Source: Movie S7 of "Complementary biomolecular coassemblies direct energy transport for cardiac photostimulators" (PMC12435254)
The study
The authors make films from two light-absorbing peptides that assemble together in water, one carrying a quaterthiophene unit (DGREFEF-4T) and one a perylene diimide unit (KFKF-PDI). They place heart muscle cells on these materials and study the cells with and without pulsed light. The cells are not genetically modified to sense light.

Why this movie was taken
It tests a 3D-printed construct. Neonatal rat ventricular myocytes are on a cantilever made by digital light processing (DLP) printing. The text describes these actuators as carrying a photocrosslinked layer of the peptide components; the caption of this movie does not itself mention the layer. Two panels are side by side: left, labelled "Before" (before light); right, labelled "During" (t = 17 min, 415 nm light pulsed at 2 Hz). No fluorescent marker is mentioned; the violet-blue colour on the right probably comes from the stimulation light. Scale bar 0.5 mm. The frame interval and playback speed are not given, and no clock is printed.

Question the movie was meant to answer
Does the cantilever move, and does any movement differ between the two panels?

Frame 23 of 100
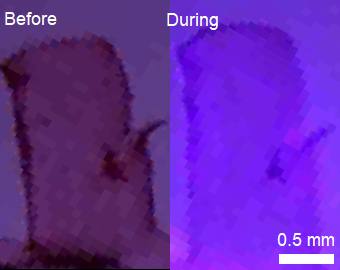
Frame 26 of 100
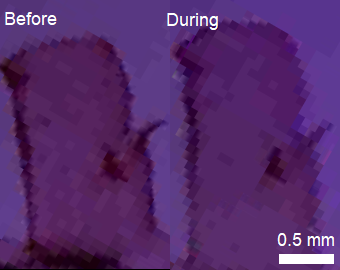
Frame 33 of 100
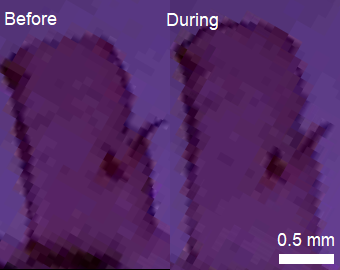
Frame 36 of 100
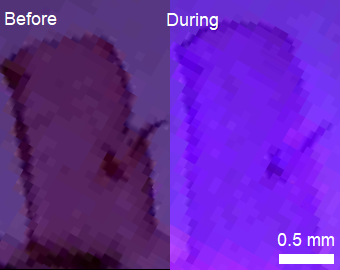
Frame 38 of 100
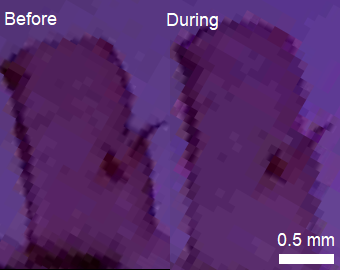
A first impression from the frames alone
Most of the stroke is already present at the clump, so the motion is concentrated near or below the base rather than along the strip. Seen: in each stroke the clump moves about 0.25–0.3 mm toward the base and the tip only about 0.35–0.4 mm. The roughly 1.3 mm of strip between them therefore shortens in projection by only about 0.1 mm, while most of the displacement arises between the clump and the base. The left edge near the lower border also appears to shift sideways at full stroke (frame 47). Established geometry: a flat, clamped strip that curls uniformly should foreshorten mainly toward its tip. A rigid hinge would need its pivot about 3.5 mm from the clump, yet in the "Before" panel the base lies less than 1 mm away. Inference: the strip is hinging or buckling near its base, was already curved, or is carried by movement of a base that is out of frame in "During". The notes' argument that the tip's larger excursion shows bending is therefore weaker than stated, and the actuator may not act as a simple cantilever.

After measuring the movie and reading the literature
The base of the beating strip moves too
In all four beats of one printed strip carrying heart cells, about two thirds to three quarters of the tip's motion is already present partway down, and the corner joining the strip to its base leaves the picture, so the strip is not simply bending from a fixed base; what moves the base was not seen.

Not testable here, so first: the plate below the strip is out of frame in the light panel, there is no side view, and I found no fixed background mark there. The cause of the motion is therefore inferred.

A strip clamped at its base should move little near the clamp and most at the tip. In one strip and 4 of 4 strokes this is not so. The tip moves 0.34-0.38 mm toward the base and the clump, about 1.3 mm nearer the base, moves 0.23-0.27 mm. The piece between shortens by about 0.1 mm. The Before panel moves at most one pixel. Compression blocks limit precision to about 3 px.

The first reader thought the base was out of frame under light. Its left corner is in fact visible at rest. A brightness measure of the corner is 0.77-0.85 of background in all 56 unlit rest frames and 0.97-1.05 at the peak of 4 of 4 strokes: the corner leaves. This shows that it moves, not how far. A rigid hinge at a fixed corner would give a tip/clump ratio near 2.4-2.5, and a fixed-base uniform curl would move the clump 1-3 px; I measured 1.28-1.53 and 25-30 px.

The supplement draws this strip as a tongue on a 3.42 mm body, with no clamp drawn. The equivalent pivot, 2.4-4.7 mm below the clump, overlaps that body, though with error it reaches beyond it. I infer that the plate flexes or shifts. A buckle near the base, sliding of the whole construct, or stage jerk are not excluded by S7 alone.

S8, a different construct, supports a moving base but not the same mechanics. The edge between its legs shifts in 9 of 9 strokes by 11-30 px, and folds appear below the legs. Against a simple match: it shifts toward the tips, usually after the right tip's peak; the reference disc itself moves up to 12 px in some frames; one stroke includes a lasting change; and on the right leg the spot hardly follows the tip, so the profile does not repeat.

The paper reports only beat rate for these actuators; Figs. 1, 5 and 6 show no cantilever. Its claim is unaffected. The nearest work opened turns projected film shape into curvature and stress, which would be unsafe here. For soft gelatin a compliant base is unsurprising, so this is a modest mechanical caution. Filming the whole body with a fixed mark and a side view would settle it.

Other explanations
1) Local buckle or S-bend between clump and base: near-parallel shift of the upper strip is expected; it does not by itself explain the corner leaving the frame in 4 of 4 strokes, but could coexist. About 0.2 as the main cause.
2) Stage or camera jerk: would give a uniform shift. The direct test, a fixed mark in the 'During' background, could not be run: texture is weak and zero-shift correlation is 0.09-0.52. Against it: stroke-locked, similar in 4 of 4 strokes, returns within about 2 px, always with shortening. About 0.1.
3) Sliding of the whole construct in plane without flexing, plus slight strip bending: not distinguishable from plate flexing here; about 0.07 (also a moving base).
4) Fixed-base uniform bending or hinge, with or without pre-curl: pre-curl lowers the predicted clump motion further. About 0.02.
5) Compression artefact: limits precision; cannot readily give four matched 25-45 px displacements that recover. About 0.01.

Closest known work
Nearest opened: PMC4725954 (passages read), muscular thin films on a chip. Same: top-view projection of a beating cardiac cantilever, on a stereomicroscope. Differs: PDMS films, with stress derived from radius of curvature by a modified Stoney equation; the passages read report no moving base. Left as new: only that in this one printed gelatin strip the base does not stay fixed and most tip travel exists at mid-strip.
Abstracts only: PMC10520681, magnetic hydrogel cantilever with engineered myocardium; PMC9417571, light-controlled muscle biobots; PMC8117231, review of printed hydrogel actuators. None was found to describe this profile.

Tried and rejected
Fixed-base hinge and uniform curl at four rest curvatures: do not fit. Shoulder landmark, lit frames and tip columns under the label: unreliable. Fixed background mark in S7: none usable. Repeating the profile in S8: came out against; over nine strokes the right tip rim moves 52-68 px in most strokes (47 in one) while the right-leg spot moves about -14 to +9 px along the image, often with matches below 0.9. First-draft statement that the S8 disc stays within 3 px was too strong: it moves up to 12 px in some frames.

